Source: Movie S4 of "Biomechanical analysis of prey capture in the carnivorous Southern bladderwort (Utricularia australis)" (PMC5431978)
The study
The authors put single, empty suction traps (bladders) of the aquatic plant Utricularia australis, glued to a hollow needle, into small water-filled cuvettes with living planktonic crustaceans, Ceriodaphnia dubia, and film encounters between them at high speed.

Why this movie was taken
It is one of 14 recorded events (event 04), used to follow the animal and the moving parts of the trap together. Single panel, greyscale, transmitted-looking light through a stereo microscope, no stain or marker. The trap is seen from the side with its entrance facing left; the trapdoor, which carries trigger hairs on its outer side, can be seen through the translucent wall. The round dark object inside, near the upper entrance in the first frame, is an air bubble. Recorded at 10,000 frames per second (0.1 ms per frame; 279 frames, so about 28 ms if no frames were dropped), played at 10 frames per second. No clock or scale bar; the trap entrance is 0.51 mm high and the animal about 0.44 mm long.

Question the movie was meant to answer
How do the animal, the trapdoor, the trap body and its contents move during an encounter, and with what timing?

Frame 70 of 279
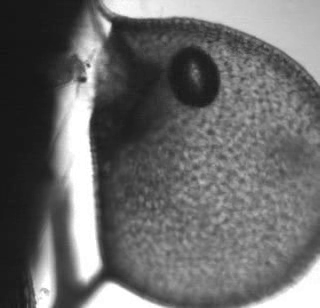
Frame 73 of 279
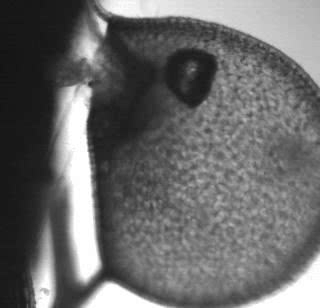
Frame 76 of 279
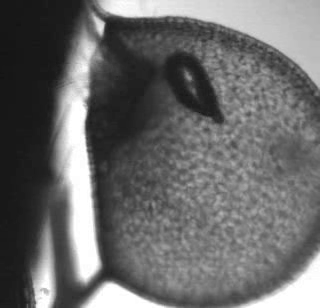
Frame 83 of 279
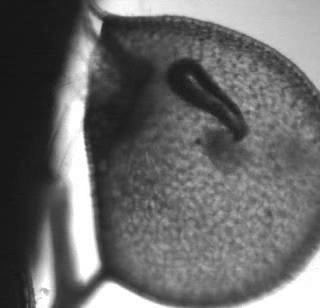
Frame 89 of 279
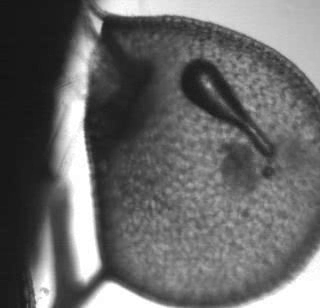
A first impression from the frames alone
The upper entrance lunges outward during suction, swings inward past its starting position as the door shuts, then slowly recovers. In the frames, the rim and door attachment move toward the prey from about frame 67 to about frame 80. They reverse, reach their inward extreme at frames 130-138 as the lower door regains its curve, and creep back by the end, while the lower corner barely moves. Simple wall recoil to a new resting shape would not need an inward overshoot. By momentum balance, water accelerated into the trap should pull the trap toward the prey. Stopping that water at the rear wall or a closing door should push it back. The mouth may therefore advance on its prey and rebound when inflow ends, although elastic ringing of the wall or mount would look similar.

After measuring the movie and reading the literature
Bladderwort trap nods forward, then swings back too far
When this underwater plant trap sucks in prey the whole bladder tips toward the animal and swings back, both already reported in the paper; in four of six films it also swings past its start and partly returns, with no sign that the closing door sets the timing.

What could not be tested comes first: no film shows a tap without suction or a stiffer mount, so what returns the trap is inferred.

The motion is real. In S4 the upper notch moves 13.9 px toward the prey by frame 85, passes its start, reaches 4.3 px inward at 125 and ends slightly forward, against about 0.02 px noise. Outline edges show a nod of the whole bladder about its lower front corner, -1.7 then +1.4 degrees, not only a lunge of the upper entrance. The nod is nearly rigid at first; later, shape change of about 2.5 px is mixed in.

All 6 events examined lunge toward the prey. Four of 6 (S4, S5, S7, S10; three traps) swing past their start and partly return. S6 shifts inward and stays; S2 stays forward. A cuvette line in S10 does not move.

The first reader's mechanism divides. Reaction to inrushing water fits direction and onset, and is the paper's own account. Reversal near the moment the jet slows is also consistent: in 5 of 5 tracked events the forward peak lies within about 1 ms of maximum prey deceleration. The door-closure part fails: the inward extreme ranges from 6.4 ms before closure to 4.6 after, and adding a kick at closure improves fits by at most 0.011 with varying sign.

I had favoured simple ringing. A further test went against its pure form: release from rest at the forward peak underfits in all six traces (R2 0.868-0.981). An early extra push, 0.3-1.9 ms after the peak, gives 0.995-0.997 in S5, S7 and S10. It helps S4 rotation (0.987), but not the S4 notch, whose best push is late, nor S6, where its sign is wrong. S4 and S10, the same trap, also give different periods. Decelerating water plus damped return on a flexible attachment is therefore my best reading, about 65%; changing wall shape could mimic the early push. The largely air-filled S5 and S7 overshoot, so internal swirl is not required.

The paper reports the 'forward strike', its inertial cause and that traps 'swung back to their initial positions'. Fig. 1, Fig. 2, Fig. 3 and Figs S1-S5, S8-S9 show no trap displacement over time. New are only the overshoot, the rotation in S4 and the missing link to closure. Vincent 2011b could not be opened. This is a modest kinematic addition to a published result.

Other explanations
1. Door closure drives the rebound: about 5% as main cause. Against: the inward extreme is 6.4 ms before closure in S5, 4.6 in S6, 3.0 in S7, 1.2 before (notch) or 4.6 after (rotation) in S4, 3.3 after in S10; 5 events, sign not constant. A kick at closure raises R2 by only 0.000-0.011 and its sign varies (+ in S7; - in S5, S10, S4; about 0 in S6). For: S4's door regains its curve about frames 120-133, near the notch peak. Closure times are published durations added to motion onset; I did not measure closure in the pixels except by eye in S4 and S7.
2. Jet deceleration at the rear wall or in the internal water pushes the trap back: about 55% as a real contributor; this part of the first reader's idea survives the early-push test, but no force was measured. Swirl is not required: S5 and S7, largely air-filled, overshoot.
3. Pure elastic ringing from rest: about 15%; underfits in all 6 traces.
4. Wall relaxation alone: about 10%. Adds lasting offsets (S4 dorsal edge 5-7 px, S6 front 9-10 px, S5 end +4 px) but does not by itself explain lunge, overshoot and return. It could also mimic the early push.
5. Camera or stage motion: under 2%; a cuvette line in S10 shows 0 px motion.

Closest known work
PMC5431978 (source, opened) is nearest: same lunge, swing-back, water-inertia and flexible-attachment explanation. Left as new: overshoot in 4 of 6 events, near-rigid rotation (measured in S4 only), and no consistent link to door closure in 5 events.
PMC4717191 and PMC5608911 (opened, keyword passages only): Utricularia trap reviews/comparisons; no whole-trap recoil in those passages.
PMC12517347 (opened, keyword passages only): fish suction feeding, discusses water momentum and ram; no tethered ringing body.
PMC3103537 (not opened; abstract opening only): spontaneous repeated firing and 'mechanical oscillations', apparently not recoil.
PMC3151700 (Vincent 2011b): tried, not available, so prior report there is not excluded.

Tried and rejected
Pure ringing from rest, claimed too strongly in my first draft, underfits. Closure kick: negligible and inconsistent. Patch tracker with a 12 px limit clipped the forward peak, replaced in a check. Interior wall texture untrackable (correlation down to 0.12). Needle edge in S4: no usable edge. S2 front rays failed and some patches in S2, S7 (n3) and S10 (n2) jumped, so were dropped. Rigid rotation alone fails during overshoot. S4 notch single oscillator gave an unrealistic 82.9 ms period and S6 an effectively infinite one. S4 and S10, one trap, gave different fitted periods (31.7 and 20.8 ms), against a fixed mount frequency. Force budget not attempted: thickness and stiffness unknown.

